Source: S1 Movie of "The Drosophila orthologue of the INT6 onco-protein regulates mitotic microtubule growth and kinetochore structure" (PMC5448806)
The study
The authors use RNA interference in cultured Drosophila S2 cells to deplete Int6, the fly orthologue of INT6/eIF3e (a translation initiation factor subunit also linked to the proteasome and the COP9 signalosome), and test what this does to mitosis.

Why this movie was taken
It is the control for live imaging of cell division in Int6-depleted cells. The paper describes its live-imaging controls as mock-treated (dsRNA made from an EGFP vector sequence; RNAi cultures were grown 5 days). Cells express histone H2B-GFP (green, chromosomes and nuclei) and mCherry-tubulin (red, microtubules and the spindle); overlap looks yellow. Red brightness differs between cells. Cells sit on concanavalin A-coated dishes. Each frame is a maximum-intensity projection of 8 spinning-disk optical sections 1 µm apart. Single panel, 37 frames; the printed clock, read as h:min:s, runs from 00:00:00 to 01:03:50. The methods give intervals of 1, 2 or 4 min for filming whole mitoses; the exact one here is not stated. No scale is given.

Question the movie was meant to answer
How do the chromosomes and the spindle behave over time in a control S2 cell, and how long do the stages of mitosis take?

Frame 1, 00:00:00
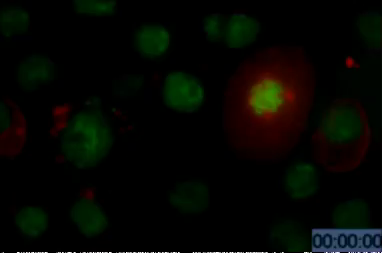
A *Drosophila* S2 cell is entering mitosis, and it is the control against which Int6 depletion will be judged. H2B-GFP marks its chromatin and mCherry-tubulin its microtubules. In such a division, microtubules nucleated at centrosomes, near chromatin and along existing microtubules build a bipolar spindle. Kinetochores attach to it, and the spindle assembly checkpoint delays anaphase until attachment is complete; the APC/C then triggers destruction of securin and cyclin B by the proteasome. Int6 has links to both translation and the proteasome, so the duration of each stage and the fidelity of segregation are the informative readouts.

The bright cell is probably in late prophase or early prometaphase. Its chromatin has condensed into a compact, lumpy mass, unlike the smoother, dimmer interphase nuclei around it. At least three tubulin foci sit around this mass: a strong one just off one side, a weaker one almost directly opposite it, and another below. They could be separating centrosomes plus extra microtubule-organizing centres, or local nucleation near chromatin. No spindle or metaphase plate has formed, and most tubulin is still diffuse in the cytoplasm, a pool available for assembly. Tubulin signal overlaps the chromatin, but in a projection this cannot prove that the nuclear envelope has opened; in S2 cells it opens first by local fenestration at the poles [PMC6003134]. Mitosis began before filming, so its full length cannot be measured from this frame.

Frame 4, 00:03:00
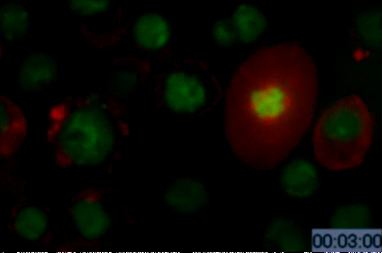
The cell is moving into early prometaphase, with microtubules gathering around chromosomes that have not yet been arranged on a bipolar spindle. The H2B-GFP mass has become slightly more compact and more deeply lobed over three minutes, as expected if condensing chromosomes are being pulled or pushed by their first microtubule contacts. The strong side focus moves in against the chromosomes and loses its prominence, so it, the focus opposite and the one below are now about equally distinct. Weaker tubulin joins them into a nearly continuous border.

Two roughly opposite foci could already be the future poles, with the third an extra microtubule-organizing centre (common in S2 cells) or microtubules nucleated near chromatin; tubulin alone cannot tell which. The nuclear envelope has probably become permeable to tubulin, but this remains unproven. Cytoplasmic tubulin brightens in neighbouring cells too, so that rise is probably an imaging change rather than increased tubulin.

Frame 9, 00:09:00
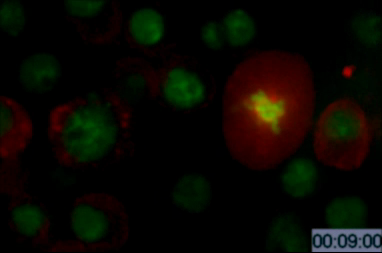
The cell is now clearly in prometaphase: microtubules are moving individual chromosomes, but have not yet aligned them on a plate. For the first two minutes the H2B-GFP mass only deepens its lobes. By 6 min, chromosome arms project on both sides of the side tubulin focus, leaving it in a pocket, and by 9 min the mass is ragged and elongated, with a long projection and one clear focus in a notch. This fits a spindle pole whose microtubules hold kinetochores while polar ejection forces, generated partly by chromokinesins in other work, push arms outward.

The foci opposite and below the side focus persist to 6–7 min, then become hard to separate from a tubulin rim around the chromosomes. The notch focus at 9 min lies roughly 70° further round the mass than the side focus did at 7 min, so either the whole array has turned or another focus has taken over. Bipolarity therefore remains unproven. Arms extending beyond the former compact outline make a permeable nuclear envelope more likely. The tubulin dip at 6–7 min is shared by neighbouring cells, so it does not indicate microtubule loss.

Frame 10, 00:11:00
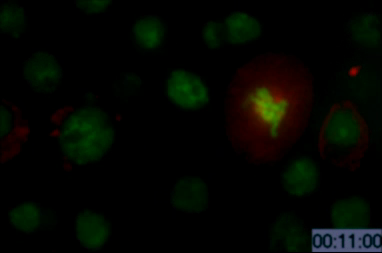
The cell remains in prometaphase, with its chromosomes still held around one clear microtubule focus and not yet gathered into a plate. Over two minutes the H2B-GFP mass keeps its irregular outline but spreads slightly. The long arm next to the neighbouring interphase cell stays extended and looks thinner, a fainter projection persists at the opposite end, and the tubulin focus stays in its notch. That persistence suggests a stable pole whose microtubules hold nearby kinetochores while the arms are pushed or left outward.

Weak tubulin signal also borders the chromatin across from the focus. If this is a second, broader pole, the elongated mass lies roughly across the future spindle axis and could be the beginning of congression; chromatin-nucleated microtubules would look similar, so bipolarity is still unproven. With unaligned chromosomes, the checkpoint is presumably still active, and no sister separation is visible. Tubulin dims in neighbouring cells too, so the drop does not report depolymerization.

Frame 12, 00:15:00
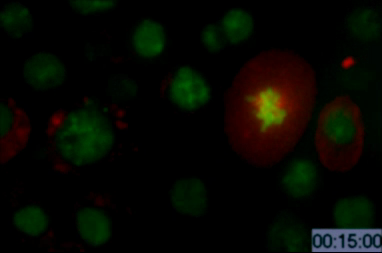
The cell is still in prometaphase, and a second strong microtubule focus is now established beside its chromosomes, which have not yet begun to gather. The original focus stays dominant in its notch at 13 min, with a weaker patch on the other flank near a rod-like chromosome or arm. By 15 min the two are equally distinct. This strengthens the case for two poles, although they lie about 120° apart around the chromatin rather than fully opposite, and no half-spindles are resolved.

The long lower arm stays extended at 13 min, then looks shorter and swings to a new angle by 15 min. Kinetochore pulling with ejection forces could turn it, but rotation out of the projection plane could look the same, and the mass as a whole is no more compact. The rod-like chromosome still projects away from the mass, so alignment is incomplete and the checkpoint is presumably still active. The general tubulin brightening is shared by neighbouring cells, so it does not report new microtubules.

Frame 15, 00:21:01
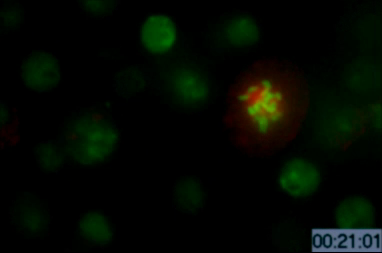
The cell now appears to be organising a short bipolar spindle, although it remains in prometaphase. By 17 min mCherry-tubulin is concentrated on both flanks of the upper chromatin, and by 19 min two foci face each other across a narrow column of chromosomes. The newer focus, near the rod-like chromosome, has become the brighter and more compact, while the original one is more diffuse. Their persistence makes two poles more likely than a transient patch. The line between them runs roughly across the cell's long axis, and much of the chromatin hangs to one side of it. A long arm extends from the column across that line, fitting ejection forces pushing arms away from the poles.

By 21 min individual chromosomes form an open, irregular cluster around a broader tubulin-rich wedge, with weaker tubulin among those on the other side. A focal shift accompanies this change, blurring some neighbouring nuclei and sharpening others, so the apparent spreading need not mean that alignment was lost. With a chromosome lying beside the stronger pole and no tight plate, checkpoint signalling presumably continues; no poleward separation into two chromosome sets is visible.

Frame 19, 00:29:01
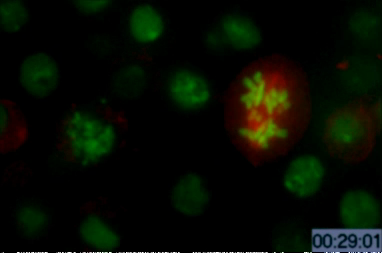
The cell is rebuilding its spindle into a longer array along its own long axis, and spreading its chromosomes over it, probably still in prometaphase. At 23 min a rod-like chromosome lies across the stronger tubulin focus from the rest. By 25 min the cluster is opening and the tubulin array is nearly round, and by 27 min a tubulin-rich gap separates a lower chromosome group from a larger upper one. At 29 min the array is nearly twice as long as at 23 min and lies almost perpendicular to the line between the 19 min foci. The upper group is itself split into two lobes, with tubulin between the groups and near the upper lobes.

The short spindle I inferred earlier may have swung round, passing through a tilted stage, or its foci may have been regrouped into new poles; the projection cannot separate these. Anaphase is possible but less likely: no metaphase plate came first, the groups are unequal, chromatin remains between them, and arms point in many directions. Kinetochore pulling combined with polar ejection could instead be arranging chromosomes around separate poles. The spreading continues over several frames, so it is not merely focal blur. Checkpoint signalling presumably persists.

A large neighbour with weak tubulin label has resolved its chromatin into condensed threads, so it is probably in late prophase.

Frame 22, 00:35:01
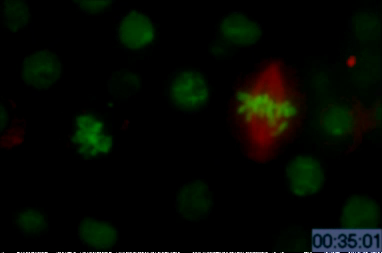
The cell has built a clearly bipolar spindle and is congressing its chromosomes onto the equator. At 31 min the upper chromosomes flatten into a band beneath a focused pole, while a lower group remains apart near the opposite pole. By 33 min most of that group has joined the band, leaving a bent chromosome on one flank and a few on the other. At 35 min one short rod lies just off a ragged plate, between two tapered half-spindles.

This convergence rules out anaphase for the earlier separation: the lower group was probably pole-proximal chromosomes awaiting bi-orientation. Capture by the opposite pole, polar ejection forces and perhaps the CENP-E homologue CENP-meta could carry them inward. The extra-pole idea is now weaker. With the plate incomplete, the checkpoint is probably still active.

A weakly tubulin-expressing neighbour also shows condensed chromosomes, which gather into a tighter mass, so it is probably in prometaphase.

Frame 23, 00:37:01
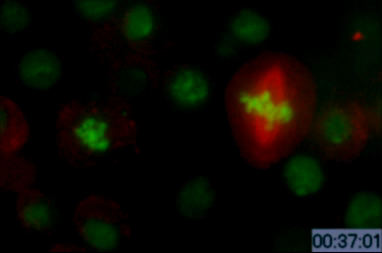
The cell is completing congression and is now in late prometaphase, close to metaphase. The short rod that lay off the plate at 35 min is no longer separate: H2B-GFP now forms one continuous, thicker band, so that chromosome has probably been carried in along the spindle, although overlap in the projection could also hide it. One arm or chromosome still points toward the lower pole and a smaller bump toward the upper one, so the plate is not yet tight. With no sister separation visible, the checkpoint is probably still restraining the APC/C, perhaps because of one or a few improperly attached kinetochores.

The two half-spindles stay tapered and opposed, which further weakens the extra-pole idea. The spindle looks shorter and its lower pole sharper, as if its microtubules were being focused, but a change in focus or tilt could look the same. Tubulin brightens in neighbouring cells too, so the now-visible cytoplasmic pool does not report spindle disassembly.

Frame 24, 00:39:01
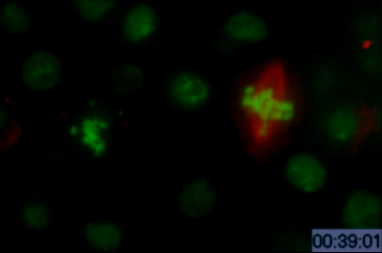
The cell is still in late prometaphase: most chromosomes stay on the equator, but at least one is not fully aligned. The rod on the lower side of the plate now reaches deeper into that half-spindle, still joined to the band by H2B-GFP signal. Polar ejection forces would normally push arms away from a pole, so its kinetochore is probably leading it poleward, as in a mono-oriented or oscillating chromosome, though tilt could also lengthen its projection. A lobe at one end of the plate has also turned toward the upper pole. My earlier statement that congression was nearly complete was therefore premature.

The half-spindles stay tapered and opposed, so bipolarity holds while attachments are corrected, and the checkpoint presumably remains active. No sister separation is visible. Tubulin dims in neighbouring cells too, so it does not report spindle disassembly.

In the weakly tubulin-expressing neighbour, the chromatin opens into a ragged cluster with a small piece set apart, supporting prometaphase.

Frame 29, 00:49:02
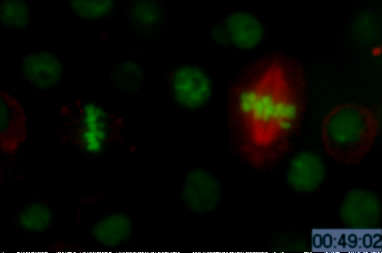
The cell has reached a near-metaphase state: its chromosomes now form a tighter plate across a stable bipolar spindle, but sister chromatids remain together. The poleward rod shortens by 41 min and merges with the plate by 43 min. The lobe turned toward the upper pole persists through 43 min, then folds into the plate by 47 min. This sequence fits correction of attachments and bi-orientation, although tilt could hide part of a rod. A shorter projection at 47 min is gone by 49 min, so it may be only a swinging arm.

One small chromosome or arm still lies just off the plate's edge, on the lower side. If its kinetochores lack proper attachment, they could sustain the checkpoint. Clear prometaphase began by 9 min, so anaphase has been delayed at least 40 min even in this control.

The neighbouring mitotic cell also congresses its scattered chromosomes, forming a plate-like band by 43 min and a compact plate by 49 min, which confirms my prometaphase reading.

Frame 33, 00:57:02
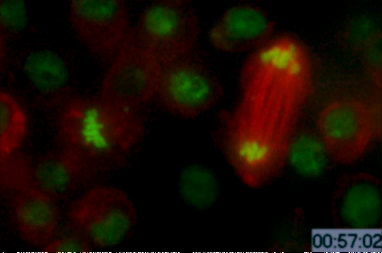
The cell has satisfied the checkpoint and gone through anaphase. The off-plate chromosome or arm joined the plate edge by 51 min, and at 53 min the plate was tight. By 55 min H2B-GFP had split into two sets with trailing arms, so APC/C has presumably triggered securin and cyclin B destruction, freeing separase to cut cohesin. Onset at 53–55 min puts it about 44–46 min after clear prometaphase.

Kinetochore-fibre shortening probably began the separation, but the spindle was already about a fifth longer at 55 min, so elongation started with it. By 57 min the sets are about three and a half times farther apart than at 55 min, lying near opposite ends of a greatly elongated cell. This lengthening is anaphase B, probably driven by kinesin-5 sliding of antiparallel microtubules. Parallel tubulin bundles between the sets fit a forming central spindle, although the overall tubulin brightening is shared with neighbours. No laggard or clear furrow is visible. The upper set looks larger, but orientation could explain that.

The neighbour keeps its plate. A small H2B spot beside it is not an unaligned chromosome: it was already there at 0 min, outside that cell's still uncondensed nucleus. It may be a micronucleus or debris, so it gives no evidence about the checkpoint.

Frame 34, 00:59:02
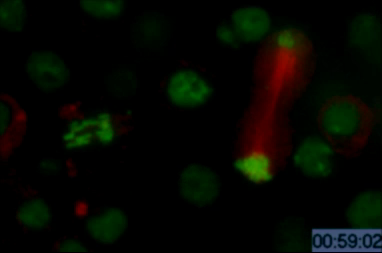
The cell is in late anaphase to telophase and has begun cytokinesis. Between 57 and 59 min its chromosome sets move about a third farther apart, so anaphase B is still lengthening the cell, while its middle narrows into a waist about two-thirds as wide as either half. The separate tubulin bundles are now gathered into one tapered central bundle. This fits an actomyosin ring, positioned by RhoA activation near the central spindle, squeezing the midzone microtubules together. Ingression becomes clear only 4–6 min after anaphase onset, so exit is fast compared with the long prometaphase. Tubulin dims in neighbours too, so it does not report disassembly. The lower H2B-GFP set now looks larger and the upper one smaller and blurred; this reversal argues that the earlier size difference reflected orientation or focus.

The neighbour has also entered anaphase, its plate splitting into two sets with trailing arms. The small H2B spot stays apart and takes no part, as expected of something outside its nucleus from the start.

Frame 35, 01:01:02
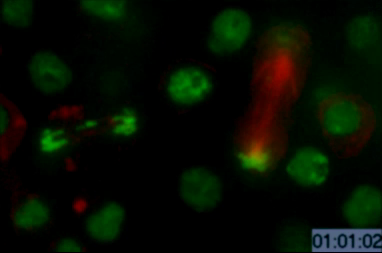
The main cell remains in late anaphase or telophase, with no clear progress in cytokinesis. Its waist is no narrower, and the single tapered bundle now looks like a broader, splayed array. Tilt or refocusing could explain this, because the upper H2B-GFP set has almost faded from the focal range while nearby nuclei also change sharpness. The chromosome sets are no farther apart, so anaphase B has probably slowed or finished. My earlier reading of a rapidly squeezing furrow was therefore too firm.

The neighbouring cell is in fast anaphase: its sets move almost three times as far apart in two minutes, their arms trailing in V shapes behind leading kinetochores. One stretched piece of H2B-labelled chromatin lags midway between them. It holds roughly one-twentieth of that cell's H2B signal, so it is perhaps a single merotelically attached chromatid, an unresolved sister pair or a fragment. The small extranuclear spot lay well to the side of the plate, so it is unlikely to be this laggard. Such errors can therefore occur in this control culture.

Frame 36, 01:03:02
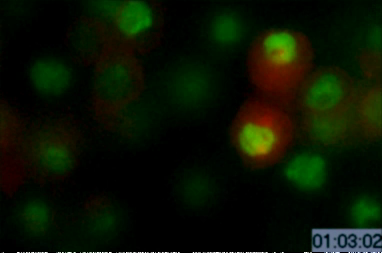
The main cell has left mitosis as two rounded daughters, each with one large, decondensed H2B-GFP nucleus. The ragged anaphase chromatin is gone, so nuclear envelopes have probably re-formed as Cdk1 substrates were dephosphorylated. The upper nucleus has a darker hollow, either a re-forming nucleolus or an indentation of its surface; a small tubulin focus lies next to it. The mCherry-tubulin bundle is also gone: tubulin is mostly diffuse, with a bright patch on the far side of the lower nucleus and a fainter one on the side facing its sister, perhaps microtubule-organizing regions. A dim gap separates the cell bodies, so the furrow has ingressed, but with no midbody resolved, abscission cannot be judged. The nuclei are about a quarter closer together than the anaphase sets were.

Two minutes seems too short for this much decondensation and respreading of tubulin. In other S2 cells a midbody and labelled central-spindle microtubules are present 14 min after anaphase onset [PMC1894651], whereas the clock here allows only 8–10 min. The focal plane has also shifted, blurring many nuclei. An unrecorded time gap is therefore likely, and telophase and cytokinesis cannot be timed from this step.

The neighbour's anaphase sets are gone too. A blurred nucleus near one of them is probably an interphase nucleus already visible there earlier, so neither its daughters nor the fate of its lagging chromatin can be identified.

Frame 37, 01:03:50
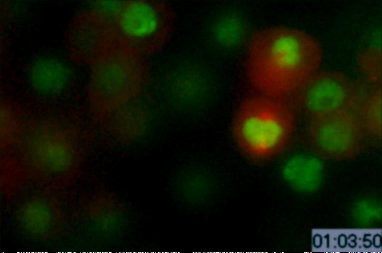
The two daughters stay in early interphase, each with one decondensed nucleus, while microtubules concentrate most clearly around the lower one. There mCherry-tubulin now forms two similarly bright patches on opposite sides of the H2B-GFP nucleus, which is indented beside the patch facing its sister. The far patch, toward the former spindle pole, could be the inherited centrosome. The other, fainter in the previous frame, could be a second microtubule-organizing centre or microtubules left from the central spindle. The upper nucleus looks narrower, and its hollow now opens to the side as a notch with a tubulin streak running toward it. That makes a surface indentation more likely than a nucleolus, although turning or loss of focus could contribute; such reshaping in 48 s again makes the end clock doubtful.

No separate micronucleus is resolved beside either main daughter nucleus. The neighbour's daughters still cannot be picked out from the blurred nuclei around their former position, so the fate of its lagging chromatin stays unknown.

This control therefore divides in two after a prometaphase-to-anaphase delay of about 45 min; telophase remains untimed.

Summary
A mitotic spindle must attach every chromosome to opposite poles before the checkpoint lets APC/C trigger sister separation. In this control S2 cell, chromatin was already condensed at 0 min, with at least three microtubule foci around it, two of them roughly opposite, and chromosome arms projected outward by 6–9 min. The chromosomes stayed scattered for a long time. Two strong foci dominated by 15–19 min, on a line across the cell's long axis. Between 21 and 29 min the array nearly doubled in length and became aligned with the long axis, while a separate chromosome group lay near one pole at 27–31 min. By 33–35 min most chromosomes had congressed onto a ragged plate between two clear half-spindles. A poleward rod at 39 min joined the plate by 43 min, and the plate was tight at 53 min. Anaphase began at 53–55 min. The sets moved far apart by 57 min as the cell elongated, with parallel microtubule bundles between them, and a waist formed at 59 min. The step from 61 to 63 min shows two interphase-like daughters and probably hides a time gap.

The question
The movie answers it partly. A control cell builds a bipolar spindle, aligns its chromosomes and segregates them into two sets without a visible laggard (35–57 min). Clear prometaphase to anaphase onset took about 44–46 min, including roughly 20 min from the first ragged plate (35 min). Other S2 cells take about 36 min from full envelope fenestration, or 44 min from the start of breakdown, to anaphase [PMC1894651], so this is not clearly abnormal. The tight plate was seen only at 49–53 min. Anaphase onset to a waist took 4–6 min. Prophase began before filming, and the doubtful clock at 63 min leaves telophase and cytokinesis untimed. The neighbour gives a second, faster example: its chromosomes were separately condensed by 29–31 min, formed a plate by 43–45 min and entered anaphase at 57–59 min, about 26–30 min later. Its daughters cannot be identified in the blurred last frames. Two cells cannot define normal timing, but the Int6-depleted cell in the companion movie held a plate for about two hours before anaphase.

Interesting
1. The main cell formed a clear long-axis spindle only after about 30 min, although other S2 cells move their centrosomes to opposite poles within about 5 min of envelope fenestration [PMC1894651]. It began with extra tubulin foci, and its axis changed by nearly 90° before congression. Clustering of extra microtubule-organizing centres or spindle rotation could explain the delay; tilt could exaggerate it. Confidence in the foci and axis change is fairly high, in the cause low. Film many controls with a centriole marker and three-dimensional tracking, and test whether pole number predicts delay.

2. The neighbour had stretched chromatin, about one-twentieth of its H2B signal, midway between its anaphase sets at 61 min. This suggests a merotelic attachment, an unresolved sister pair or a fragment, showing that the control background is not error-free; its rate needs many cells. Confidence in the laggard is fairly high, in its cause low. Use a CENP-A (CID) marker and score laggards across cultures.

3. The lower daughter had two tubulin patches on opposite sides of its nucleus at the end. One could be the inherited centrosome and the other a central-spindle remnant or extra organizing centre. Confidence in the patches is high, in identity low. Stain for centriole and midzone proteins, and film without gaps.

